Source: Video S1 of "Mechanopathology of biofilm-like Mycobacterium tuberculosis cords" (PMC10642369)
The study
The authors infect lung-on-chip devices, made with primary alveolar epithelial cells, endothelial cells and macrophages at an air-liquid interface, and study how Mtb grows and interacts with host cells.

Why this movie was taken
It follows wild-type Mtb (Erdman strain), starting from single bacteria, in the first host cell infected, in murine chips. Four clips play one after another: a macrophage, then an epithelial cell, in chips with normal surfactant; then a macrophage, then an epithelial cell, in surfactant-deficient chips. Bacteria express tdTomato (amber). Macrophages express GFP (blue, by the colour code of a related figure); epithelial cells carry no stated label, and bacteria not overlapping GFP cells over time were assigned to them. Wide-field time-lapse, 20x objective, one image every 1.5 h. The clock is in hours, probably after infection, and appears to restart between clips (first frame 96 h, last frame 108 h). Scale bar 50 µm.

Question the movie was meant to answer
How do the bacteria grow over time, and what size and shape do the microcolonies take, in each host cell type and surfactant condition?

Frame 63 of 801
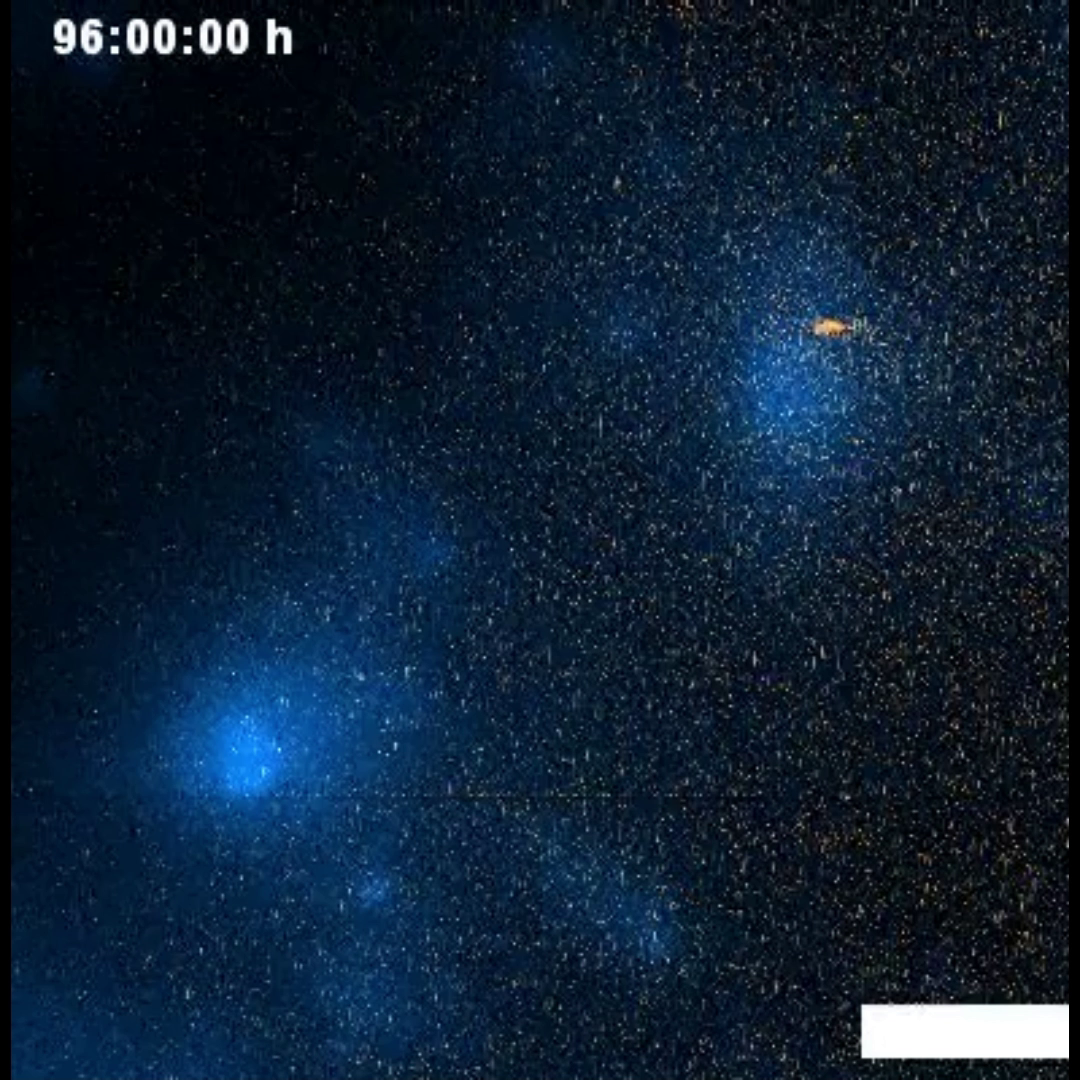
The system is a rebuilt alveolus: primary alveolar epithelial cells face air, endothelial cells lie beneath them, and macrophages patrol the surface. Type II epithelial cells normally secrete surfactant, a lipid and protein film that lowers surface tension and also coats inhaled microbes. Macrophages engulf Mtb, but in other work the bacterium often blocks phagosome maturation and replicates inside, dividing about once a day on average in lung-chip macrophages with normal surfactant (PMC7735758). The experiment asks how host cell type and surfactant shape that growth, and what form each microcolony takes.

By the stated clip order, this is a macrophage in a normal-surfactant chip. At 96 h the infection is still small: one compact tdTomato focus, about 9 µm long, lies within the dim outer part of a GFP-positive macrophage, off its brightest region. That fits one bacillus enlarged by wide-field blur, or a few daughters packed together; the frame cannot separate these. Nor can one projected view prove the bacteria are inside, so the assignment depends on the two signals staying together over time. Neighbouring macrophages, including a brighter one, carry no resolvable bacteria, so infection here is sparse and later growth can probably be traced to this focus. The epithelium is unlabelled and cannot be judged.

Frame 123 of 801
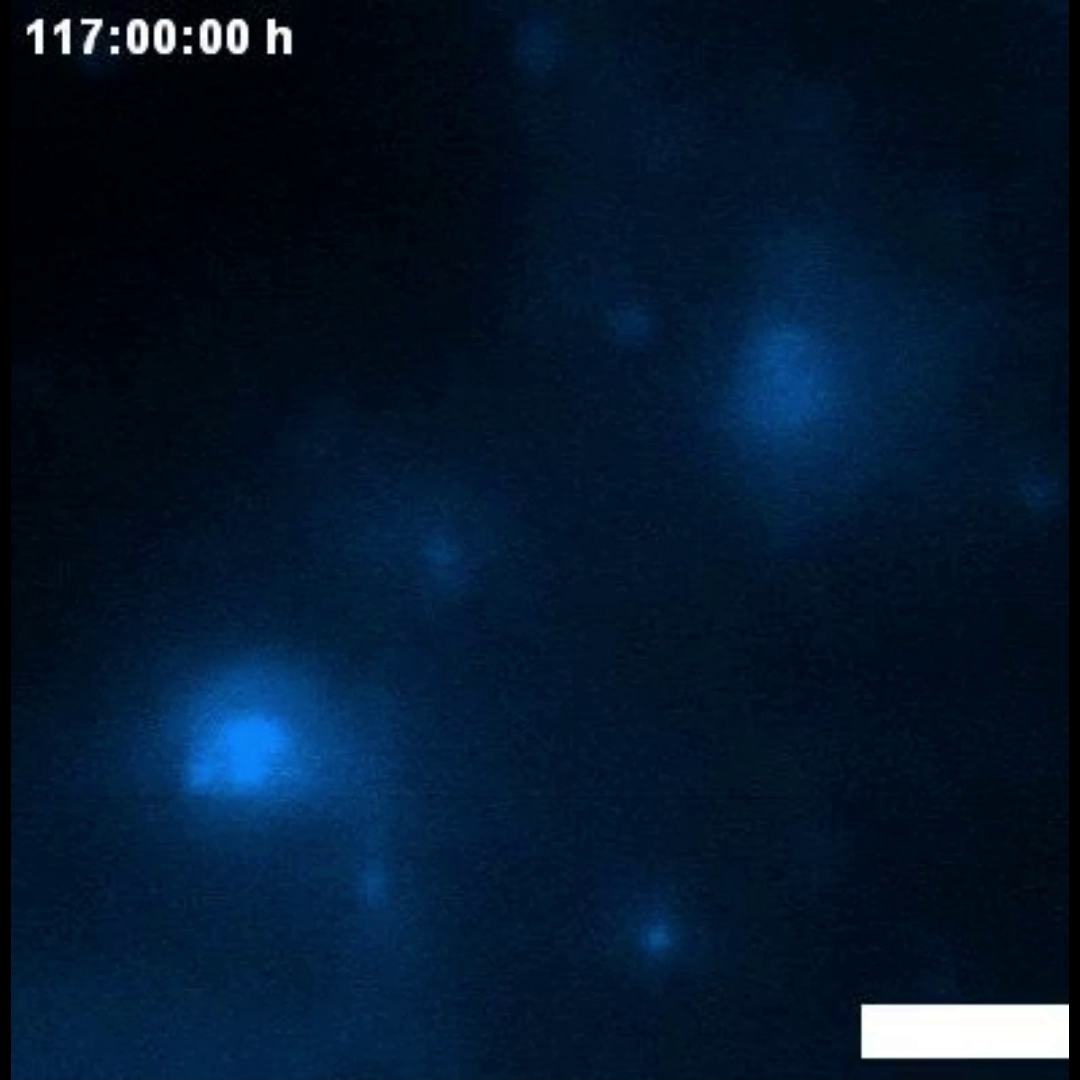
The bacteria are probably growing slowly inside a macrophage that stays in place. The tdTomato focus lengthens from about 9 µm at 96 h to about 10 µm at 100.5 h, 12 µm at 105 h and roughly 13 µm at 109.5 h, then is bent and less rod-like at 114 h, still over the upper part of the same macrophage. This fits elongation and perhaps one division, with daughters remaining together, but blur and changing contrast prevent a count. Overlap at five successive sightings strengthens the macrophage assignment.

The bacteria appear only every 4.5 h. In the images between, and at 117 h, the focus and the channel's background speckle vanish together, so tdTomato was evidently recorded in every third image and its absence is not bacterial killing. A second tdTomato signal at the field's upper edge, clear by 109.5 h, cannot be assigned to a host.

The infected macrophage keeps its GFP and shape. Nearby, the brightest macrophage gains a side lobe by 106.5 h, from a protrusion or a touching cell, and an elongated one shrinks to a compact spot, perhaps retracting or rounding up.

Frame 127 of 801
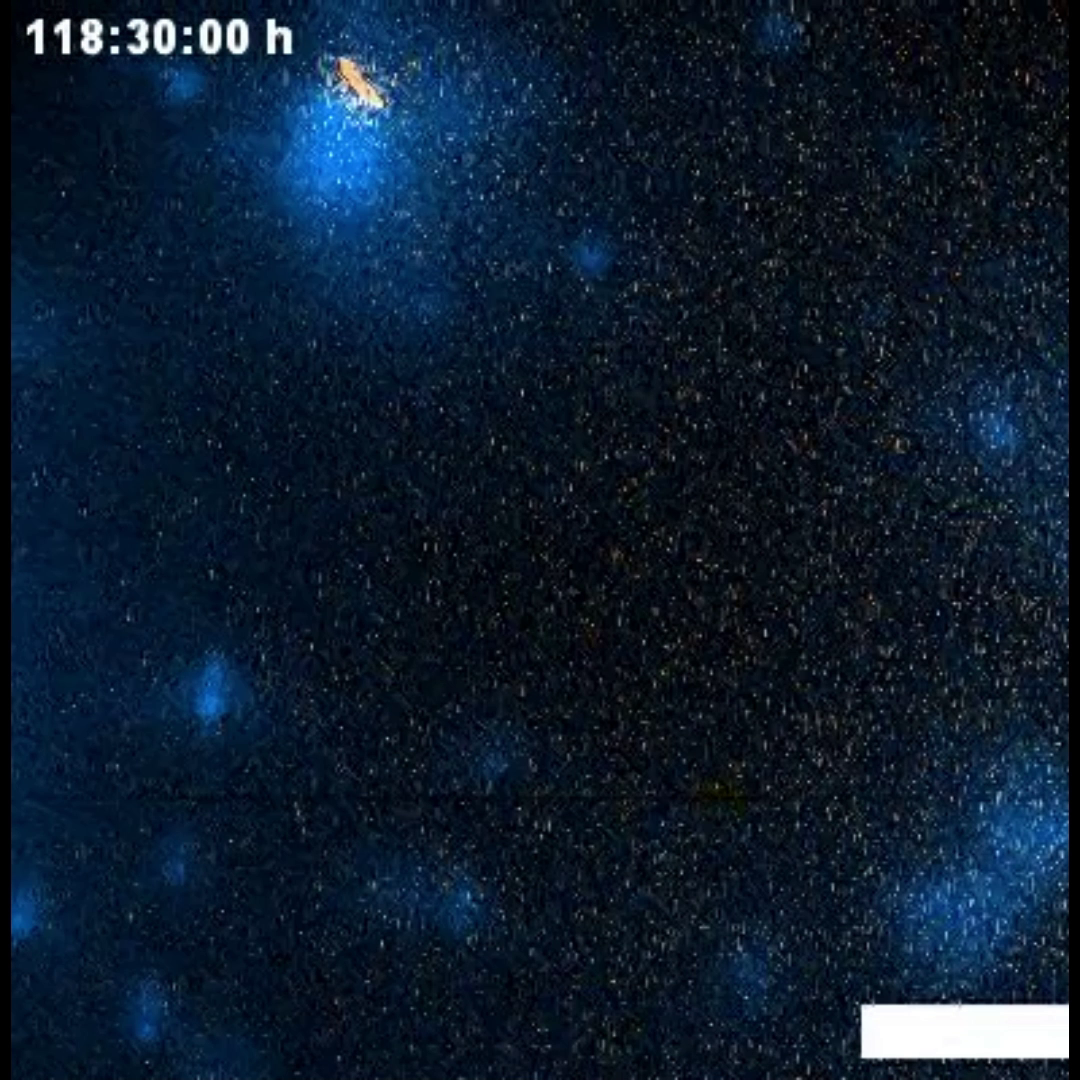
The infected macrophage has kept its bacteria, and the microcolony still looks small and compact. All the cells appear to jump about 120 µm, but the infected macrophage and three small GFP-positive spots around it keep their spacing. The imaged field therefore moved, and the cells did not migrate. By this match, the brightest macrophage has passed out of view rather than died.

The tdTomato focus is back on the upper side of the same macrophage, supporting the reading that its absence at 117 h was a missing channel and not killing. It is now about 16 µm long, straight and tapered, against roughly 13 µm at 109.5 h. That fits slow replication, with daughters probably staying aligned end to end or side by side, but stronger contrast could account for some of the gain. The focus lies at the edge of the bright cell body, so an intracellular position remains likely but unproven. The macrophages newly in view show no clear bacteria.

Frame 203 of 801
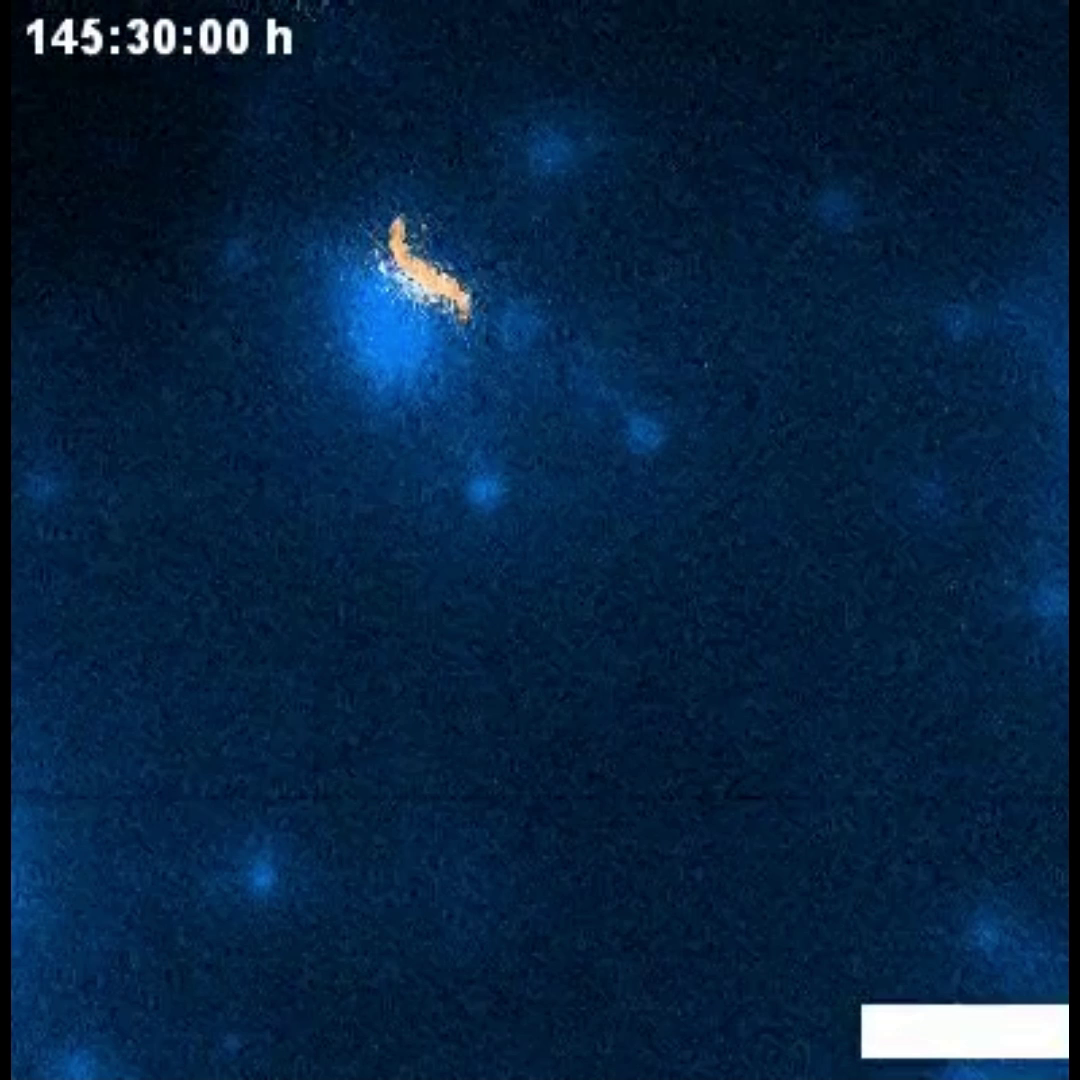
The bacteria are replicating in this macrophage, and their daughters are staying together as a cord-like bundle instead of scattering. The tdTomato focus lengthens fairly steadily, from about 16 µm at 118.5 h to 24 µm by 132 h and roughly 30 µm along its curve at 145.5 h. It is now too long for a single normal bacillus, and a near doubling in 27 h fits Mtb's slow division, although brightness-dependent blur makes length a rough proxy for number. In other work, the waxy Mtb envelope holds daughters side by side in cords; that probably happens here.

The bundle pivots beside the macrophage body and then bends, perhaps through host movement or growth in a confined space. The macrophage keeps its GFP-bright body, so it has not visibly lysed. Its dim trailing extension fades by 145.5 h, when a small GFP-positive spot lies near its former tip, suggesting retraction or fragmentation, or a focus change. The bundle now reaches past the bright body, so full enclosure remains unproven. The shared shift of most cells is field drift.

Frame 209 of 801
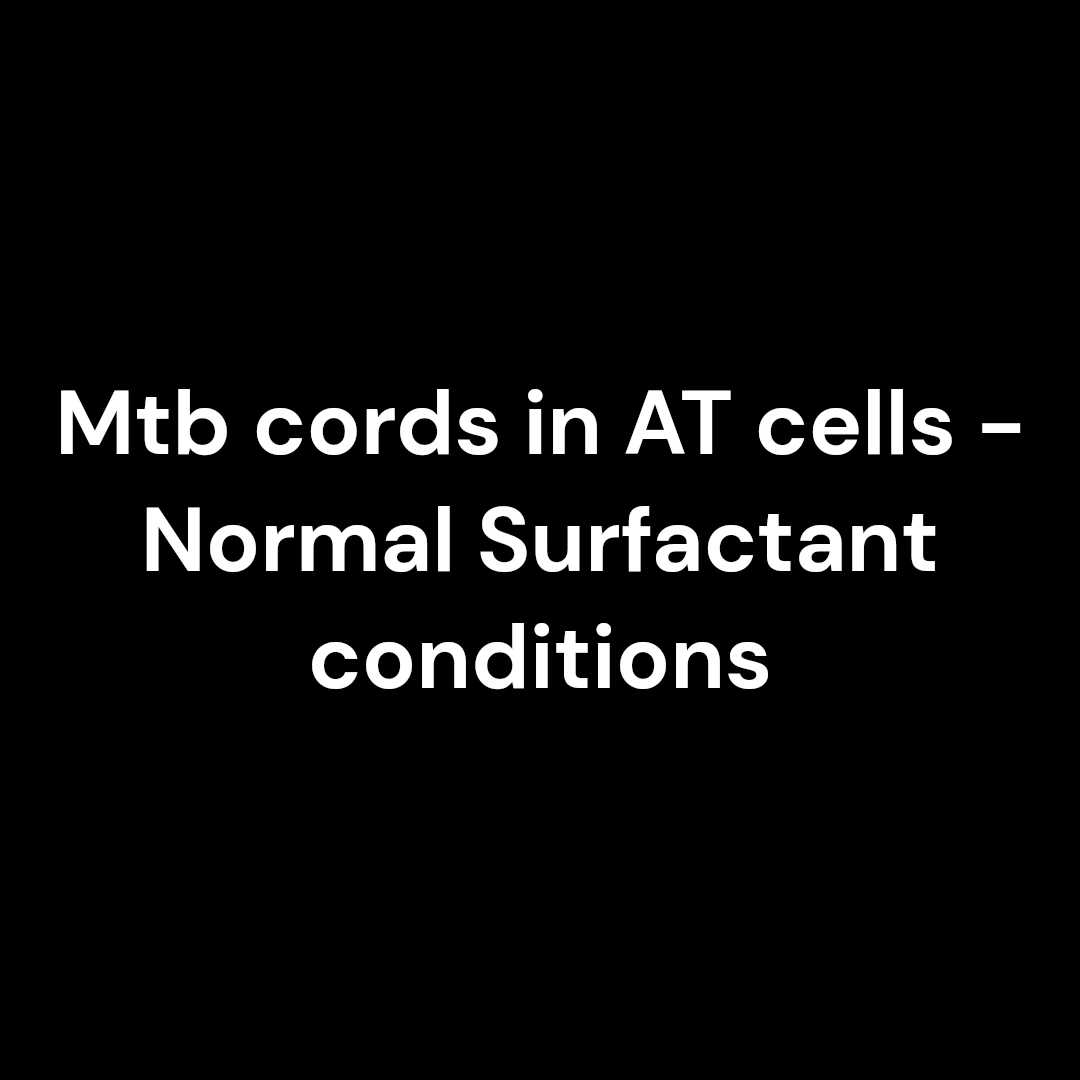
No new biology is shown here: the macrophage clip ends at 145.5 h with the bundle and its host unchanged, and a title card introduces Mtb in alveolar epithelial (AT) cells, still with normal surfactant. Over 49.5 h, the bacteria in the first macrophage grew from a compact focus of about 9 µm into a curved bundle of about 30 µm, while the host kept its GFP-bright body.

The card calls the epithelial microcolonies "cords", so the authors read them as aligned, adhering bacteria. That label is their interpretation, and the shape still has to be judged from the frames.

The host now changes. AT cells are not professional phagocytes; in other work they take up Mtb less readily and lack much of the macrophage's killing machinery, so growth could differ. Because they carry no stated label, bacteria are assigned to them by lasting non-overlap with GFP, which cannot by itself exclude extracellular growth.

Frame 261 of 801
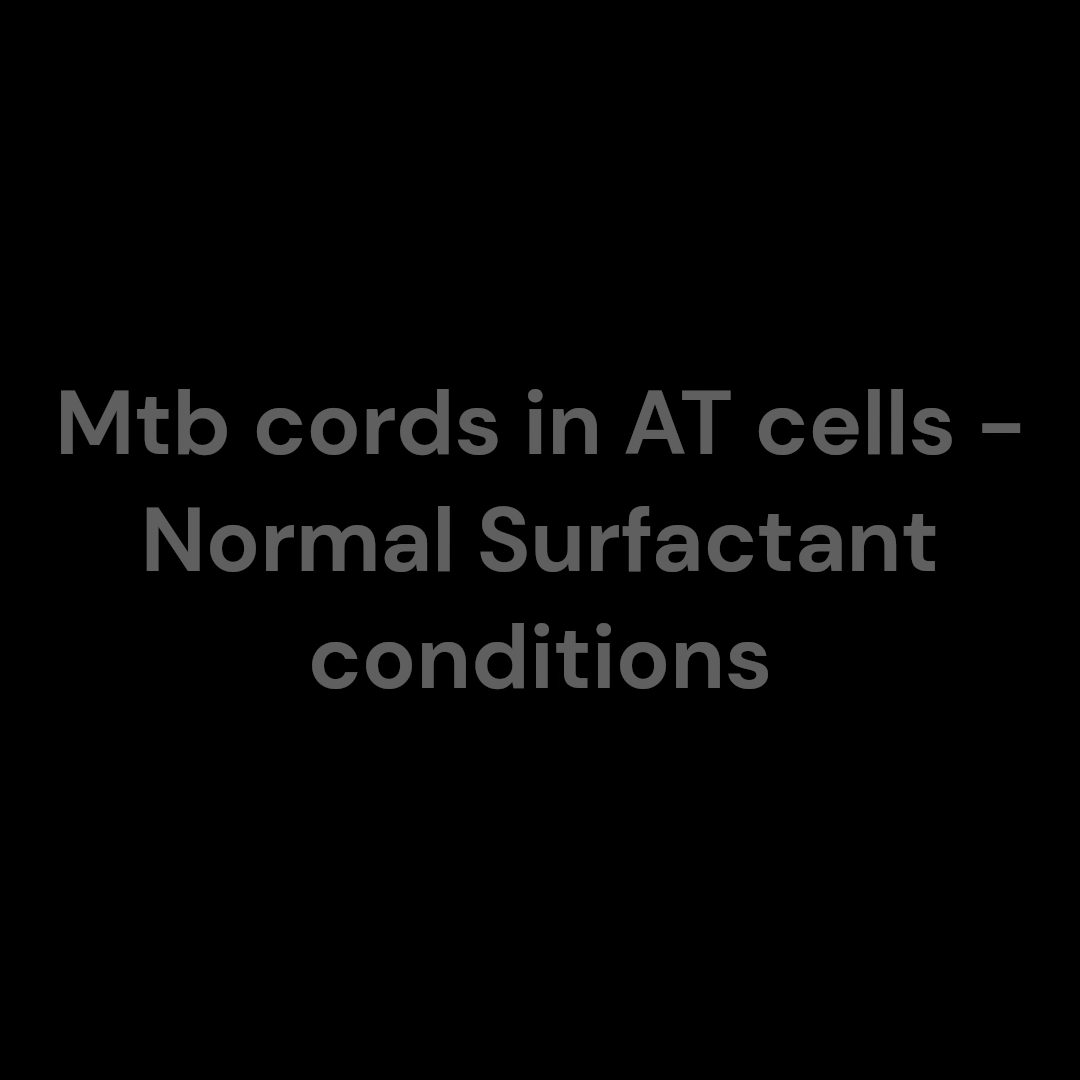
The bacteria and their hosts cannot be followed over this interval, because the title card for the epithelial (AT) cell clip simply stays up and then fades. The bundle in the macrophage, last seen at about 30 µm and 145.5 h, therefore remains the only growth evidence so far, and nothing here changes its reading.

The next clip keeps surfactant normal and changes the host, so a difference in growth or microcolony shape could reflect the epithelial cell's environment. With one microcolony per host, however, it could equally be variation between individual bacteria or a different starting size. The useful comparison will be fold growth over matched hours, and whether the daughters again stay aligned as a bundle. If they do, cohesion probably comes mainly from the bacteria themselves and not from confinement in a macrophage.

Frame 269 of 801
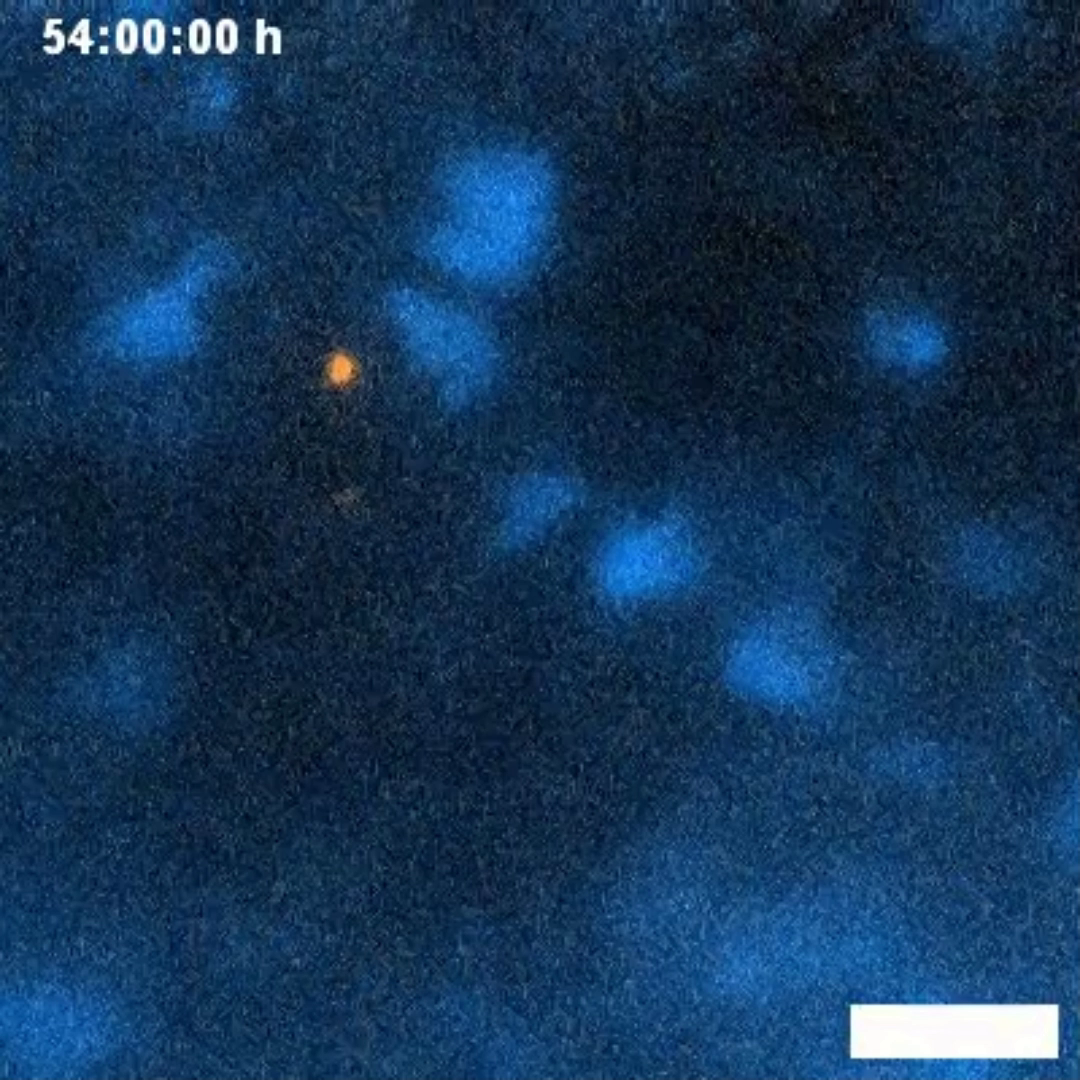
The second infection begins with a single compact tdTomato focus sitting between macrophages, not on one. At 54 h it is round and about 8 µm across, which fits one bacillus, or a few daughters, enlarged by blur. The nearest GFP-positive macrophage ends roughly 10 µm away, so an unlabelled alveolar epithelial cell is the likely host. One frame cannot exclude a bacterium lying on the epithelial surface, in a thin macrophage extension too dim to see, or in a macrophage with little GFP; lasting separation from GFP would strengthen the assignment.

A much fainter tdTomato spot lies about 30 µm away and could be another bacterium, out of focus or weakly expressing, or just background.

This focus resembles the first macrophage's in size, but it is seen 42 h earlier on the clock. Growth should therefore be compared over equal elapsed time and not by final size. No cord is visible yet, and the macrophages nearby carry no clear bacteria.

